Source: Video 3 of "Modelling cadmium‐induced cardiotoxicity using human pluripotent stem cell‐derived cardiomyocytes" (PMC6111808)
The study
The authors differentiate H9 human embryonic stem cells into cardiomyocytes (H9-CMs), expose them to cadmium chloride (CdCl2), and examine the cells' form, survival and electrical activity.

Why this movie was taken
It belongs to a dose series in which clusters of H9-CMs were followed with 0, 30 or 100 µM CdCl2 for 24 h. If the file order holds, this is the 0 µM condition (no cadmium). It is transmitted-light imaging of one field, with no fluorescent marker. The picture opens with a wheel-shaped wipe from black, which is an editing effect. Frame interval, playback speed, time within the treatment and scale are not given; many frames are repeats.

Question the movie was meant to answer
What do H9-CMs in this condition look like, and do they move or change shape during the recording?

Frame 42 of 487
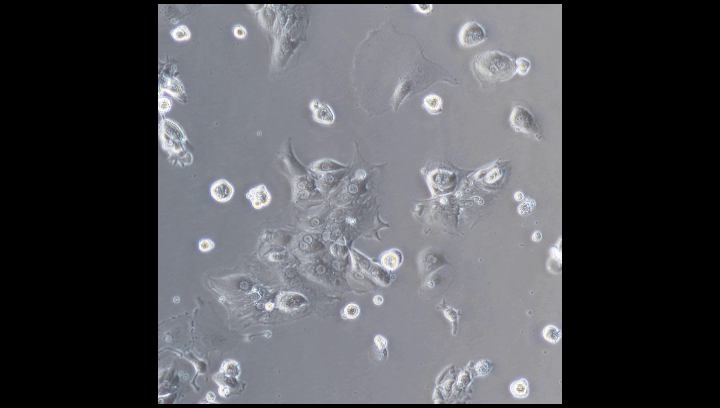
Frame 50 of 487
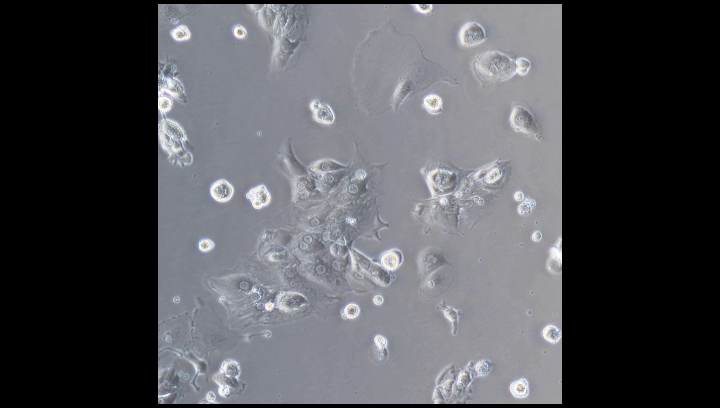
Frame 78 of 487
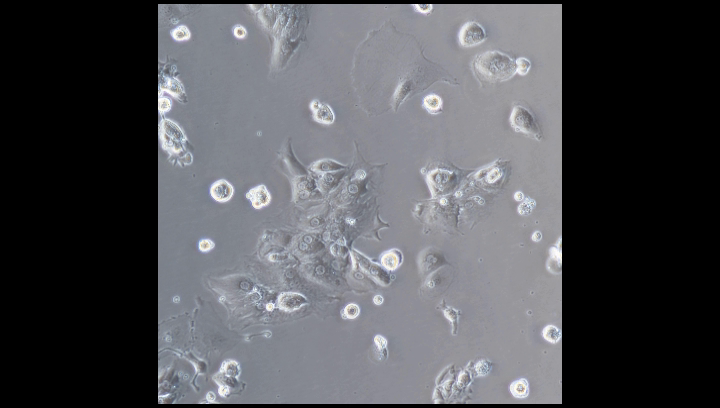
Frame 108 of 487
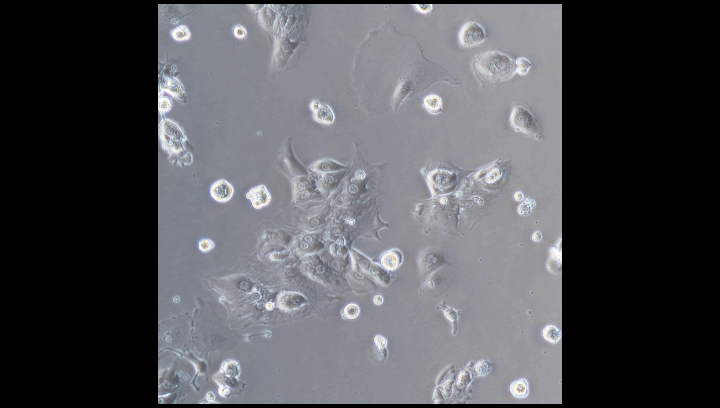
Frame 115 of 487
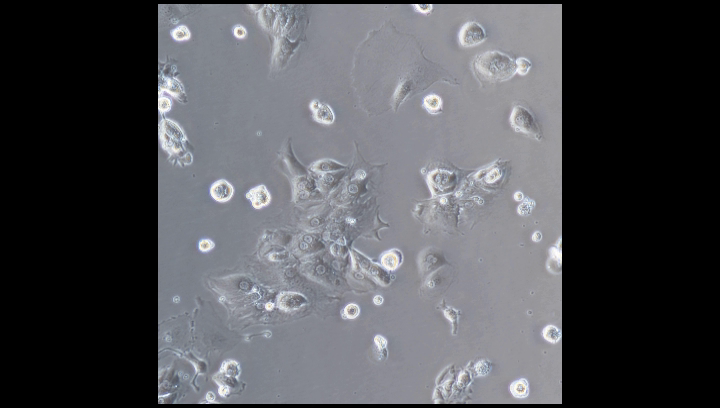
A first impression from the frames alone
Two neighbouring islands slide through coincidence without locking. The notes record the second island contracting while the main island lies flat (frame 42), contracting together with it (frame 399) and slightly ahead of it (frame 472 against 477). The measured intervals are about 73 and 79 frames, so the lag should shrink by about 6 frames per beat, and it does pass through zero. Weakly coupled oscillators usually linger in step near coincidence, but here the second island moves ahead on the next beat. This is stronger evidence for no effective coupling than different rates alone, because it tests the moment when locking would be easiest. The pass happens only once and images refresh about every five frames, so very weak coupling is not excluded.

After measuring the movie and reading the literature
Two heart-cell islands drift through step, pausing once
Two neighbouring patches of lab-grown heart cells beat at slightly different rates and drift into and past step with one beat's hesitation, which fits ordinary independent beating but cannot show that the patches ignore each other.

Heart muscle cells in electrical contact beat together; separate patches usually keep their own time. The first reader said two islands slide through coincidence without lingering, and took that as strong evidence that they are uncoupled.

What counts against that comes first. In one of six steps, at coincidence itself, the drift all but stops. Only one pass was recorded, so whether the pause recurs cannot be tested, and nothing in the movie tests for a physical connection.

The drift is real. About 90 distinct images underlie the 487 frames, and fitting whole contractions times a full beat to within half a frame in simulation. The second island's lag runs 33, 24, 16, 10, 3.3, 2.4 and -5.3 frames; the first and last values use partly recorded beats. Parts of one island keep a fixed lag, so the method recognises coupled tissue. The first reader missed the beat near frame 318, which makes two near-coincident beats, and overstated the last lead, which is about one image.

Is the pause a pull or jitter? Simulated uncoupled pairs rarely stall just there (0.4-2.3%, computed after seeing the event). In two of three other crossings the step just after coincidence was also the smallest for that pair, as a weak pull predicts. Yet over nine pairs in two movies slow steps are no commoner near coincidence (2 of 14) than away from it (5 of 30), and four of four crossings passed without locking. Pairs share islands, so these counts are not independent. Here the step after the pause was full-sized, and the approach slowed where the usual coupling model predicts hurrying. I favour jitter at about 75%, and weak coupling at about 20%.

Passing zero is weak evidence in itself. Simulated pairs with moderate coupling pass zero too, and models that would eventually lock fit inside the confidence range. Four rates in this field, three in s004, and one in the connected sheet of s002 are better evidence for separate pacemakers. The cadmium movies show no beating cells I could time.

This is most probably Supplemental Video 2, digested untreated cells, used by the paper only to show beating. The passages and figures examined do not time islands against one another. That separate human cardiomyocyte clusters beat at their own rates until they touch is published. What remains is one lag trace through one coincidence: an ordinary result. A recording of several minutes at a faster frame rate would show whether the pause recurs.

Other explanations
1. Weak attractive coupling through the substrate or an unseen process, about 20%. For: the stall is at coincidence, with the second island's longest interval and the main island's shortest complete one; 2 of 3 other crossings slow just afterwards. Against: here the next step is a full -7.7; sine coupling should hurry the pair before coincidence, but the approach slowed; slow steps are not enriched near coincidence (2 of 14 against 5 of 30). Models that would lock lie inside the fitted range.
2. The pair is settling into lock at a small lag (5% or less, a subset of 1). A simulated locked pair (K=6, detuning 2.9) ends at -3.3 +/- 2.5 frames, near the observed -5.3. The film stops too soon to exclude it.
3. Sampling artefact making the stall, under 5%. It survives either time base and 4 of 4 choices of main-island region (steps -0.2 to -1.4).
4. Aliased 24 h time-lapse instead of real-time beating: unlikely. Contractions are smooth over several images with a faster rise than fall, and file order and content indicate Video 2. Playback speed is unstated.

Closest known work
Nearest, PMC8178324 (opened): two human ES-cell-derived cardiomyocyte clusters had different mean intervals before contact (1.97 and 1.21 s) and synchronised after being pushed together. Same: separate human clusters keep separate rates. Differs: interval distributions, not beat-by-beat lag through coincidence. Left as new: only the lag trace of one pair through one coincidence, which does not change the known conclusion.
PMC517946 (opened): isolated rat cells beat independently and synchronised about 90 min after contact; single cells, other species.
PMC5684290 (opened): states that isolated cardiomyocytes beat only independently and synchronise on contact; model.
PMC4710702 (opened): calcium synchrony within iPS cardiomyocyte clusters, not between separated islands.
PMC8313529 and PMC5797104 (search abstracts only): mechanical communication between cardiac spheroids, and theory of mechanical entrainment; routes for rival 1.

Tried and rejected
Threshold crossings alone: 1-2 frame errors from sparse sampling, replaced by template fitting (s004 refitted). Straight-line lag: residual SD 2.5 frames, curved fit 1.65. Sine-coupling fit: too few beats to separate no coupling from moderate coupling. Passing zero as a test of coupling: rejected, because simulated coupled pairs also end below zero. Interval against phase in all pairs: no shared pattern seen by eye, few beats each. The half-drift criterion for slow steps is crude where the mean drift is small (second-left, -2.0), which supplies 1 of the 2 near-coincidence slow steps.

